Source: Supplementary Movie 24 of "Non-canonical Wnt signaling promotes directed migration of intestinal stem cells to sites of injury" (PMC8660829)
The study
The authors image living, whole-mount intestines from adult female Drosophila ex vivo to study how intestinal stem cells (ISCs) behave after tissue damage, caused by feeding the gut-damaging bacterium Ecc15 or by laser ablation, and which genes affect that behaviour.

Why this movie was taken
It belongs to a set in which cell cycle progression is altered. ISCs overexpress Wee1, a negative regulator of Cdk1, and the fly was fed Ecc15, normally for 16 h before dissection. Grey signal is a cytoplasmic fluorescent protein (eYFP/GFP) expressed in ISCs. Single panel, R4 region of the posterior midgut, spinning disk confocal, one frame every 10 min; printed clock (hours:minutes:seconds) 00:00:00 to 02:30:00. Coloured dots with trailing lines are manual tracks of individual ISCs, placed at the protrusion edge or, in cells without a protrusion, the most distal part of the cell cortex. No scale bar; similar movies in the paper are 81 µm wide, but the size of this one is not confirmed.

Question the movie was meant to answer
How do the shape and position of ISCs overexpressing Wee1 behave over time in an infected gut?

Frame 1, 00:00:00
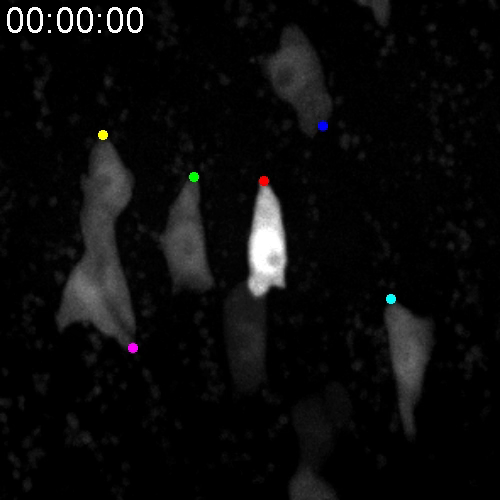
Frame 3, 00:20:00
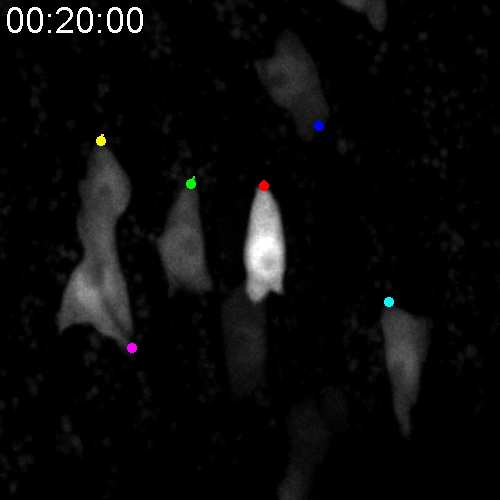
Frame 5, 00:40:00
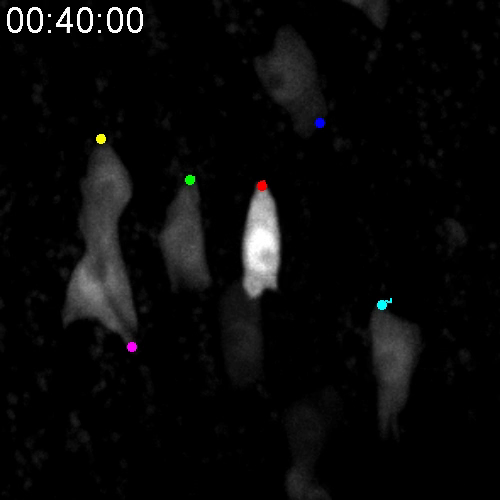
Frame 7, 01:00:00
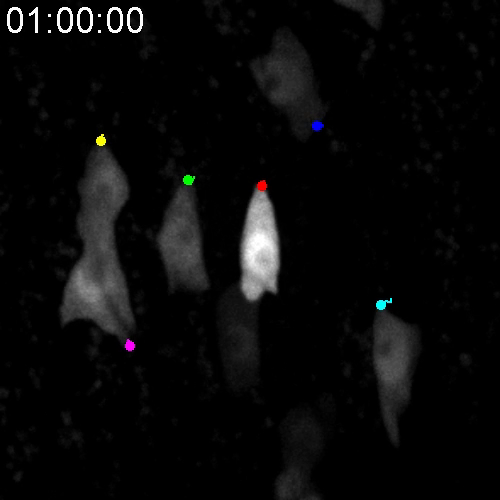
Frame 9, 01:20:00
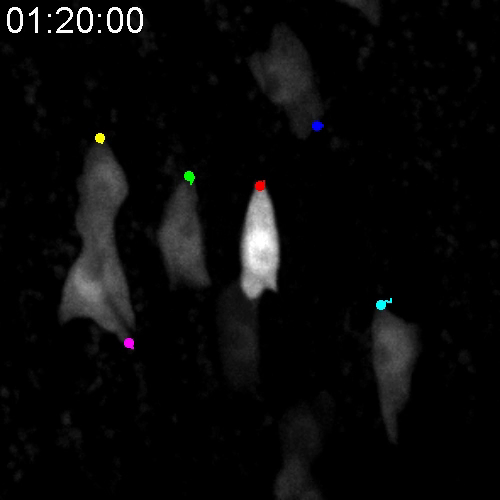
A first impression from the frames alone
ISC tips converge: the labelled field seems to shrink slightly along both axes rather than drift. Seen: the tracked points do not share one displacement. Read approximately from the contact sheets, points nearer the long-tailed ISC shift sideways toward the joined group more than the joined group's own tips do. The joined group's lower tip, and late on the long-tailed ISC, move toward the upper cells more than those cells move. The distance between the joined group's two tips falls by roughly one twentieth, with fluctuations. Earlier notes called this group neither stretching nor contracting appreciably over shorter windows. Inference: a few-percent contraction of the gut wall along both axes, perhaps rising muscle tone or explant relaxation, would explain the graded shifts, the apparent tip draw-in and labelled cells entering at the lower edge. Tilt alone would mainly foreshorten one axis. If right, absolute tip tracks in such movies contain a strain component that should be subtracted before motility is scored. The long-tailed ISC's lengthwise shift comes mostly from the last two frames and includes an uncertain point placement.

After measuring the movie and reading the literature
Gut-wall shrinkage carries tracked stem cells along
In this one movie of an explanted fly gut the imaged tissue, unlabelled background included, shrinks by about 3-5% along each axis over 2.5 hours and carries the tracked stem cells with it, but other guts in the same paper shrink or stretch by similar amounts, so it looks like ordinary sample deformation and not stem-cell behaviour.

What drives the motion was not tested: there are no raw stacks, no muscle label and no relaxed gut. The claim is therefore limited to what one movie shows.

The convergence is real. Seven labelled bodies, followed without the manual dots, approach one another by 4-5% along each axis, and affine motion fits better than a uniform shift (1.9 against 5.0 px rms). With labelled cells masked, background puncta give -3.2% and -5.3% (41 of 49 patches), and all four half-fields converge on both axes. The method returned about 0, -4 and +4% for known scalings. The sideways part comes within about 40 min, the lengthwise part grows late.

Because unlabelled tissue does the same, this is not stem-cell migration. The long-tailed cell's body moves 3.64 µm in the raw image, past the paper's 3 µm criterion, and 0.93 µm relative to the background fit; plain translation already reduces it to 1.84 µm. The shortening between the joined group's tips is predicted by the puncta (11.2 px against 10.1 px seen). Correction is imperfect: affine motion beats raw for 7 of 7 bodies but 4 of 6 dots, and beats translation for 5 of 7 bodies and 4 of 6 dots.

Slow deformation of the explant is the best account. Muscle is plausible: a doubled cell tail at 2 of 16 frames suggests movement during a stack, as documented in this organ (PMC6277200), and no relaxant is listed in the saline. Against a simple contraction, cells do not shrink in step with the field, and cells and puncta are offset by about 3 px, so tilt or settling of the tube may contribute.

It is not a general contraction either. Of four other movies with usable fits, one (EB) converges on both axes, EE shortens along x, and the Arp3 RNAi and uninfected guts mainly stretch; the EE patch and cell fits disagree at frame 8. Wee1 RNAi could not be measured at the end. Nothing ties the strain to Wee1 or infection.

The paper anticipates sample movement: guts with little movement were chosen and background served as reference if necessary. Fig. 6B shows this field without background motion; Supplementary Fig. 7 has no Wee1 data; Fig. 1 and Supplementary Fig. 1 plot tracks from each cell's own start. Gut motion and its correction are known. What is left is a small caution about position-dependent motion in absolute tracks; the authors' conclusion that few Wee1-overexpressing cells migrate is unaffected.

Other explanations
1. Tilt, roll or settling of the curved tube under projection: about 0.2 as main cause, probably a contributor. For: cell-to-puncta offset, non-affine residual, falling field intensity (11.2 to 8.6), a cell entering at the lower edge. Against: shortening on both axes in every half of the field; from flat, 4% needs roughly 16 degrees of tilt (my geometry). Untested without stacks.
2. Active stem-cell convergence: about 0.02. Against: masked background converges too.
3. Dot placement or noise: about 0.01 for the field result; strain is found without dots and calibration is clean.
4. Display rescaling or magnification change: about 0.02. Against: x shortens early and y late.
5. Wee1- or infection-specific contraction: about 0.03. Against: sign varies between movies; one movie per condition cannot test it properly.

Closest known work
Nearest: PMC6277200 (opened by passages), windowed live fly midgut. Same: about 90% of raw movies blurred by gut contractions and animal movement; duplicated cells within one stack projection shown; corrected with StackReg and Correct 3D Drift. Differs: no slow in-plane strain reported in the passages read. Left as new: only the percent-level figure and its changing sign between these guts.
PMC9578704 (opened by passages): peristaltic movement persists in agarose-held explants, reduced by isradipine; no strain seen.
PMC9450890 (opened by passages): isradipine used against muscle contraction ex vivo.
PMC7576353 (opened by passages): drift of agarose-held fly explants, corrected for tissue contraction.
PMC11142724 (search abstract only, a check, not opened): tracking in deforming tissue by deformable registration.

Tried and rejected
- Strain from dots alone: same direction, noisy.
- First puncta fit had shifts clipped at 18 px; repeated with a shifted window and clipped matches dropped (a check versus 27).
- Within-cell affine fits: inconsistent, do not support uniform shrinkage of cells.
- Gradient and tail-run detector for doubling: did not single out frames 11 and 15, so the doubling rests on viewing.
- "Subtracting strain tidies all tips": rejected. Raw to affine improves 4 of 6 dots; translation to affine also 4 of 6, and blue is much better with translation alone.
- Wee1 RNAi: early frames mildly stretch, last frame unusable.
- General "contraction": rejected, 1 of 4 other movies.

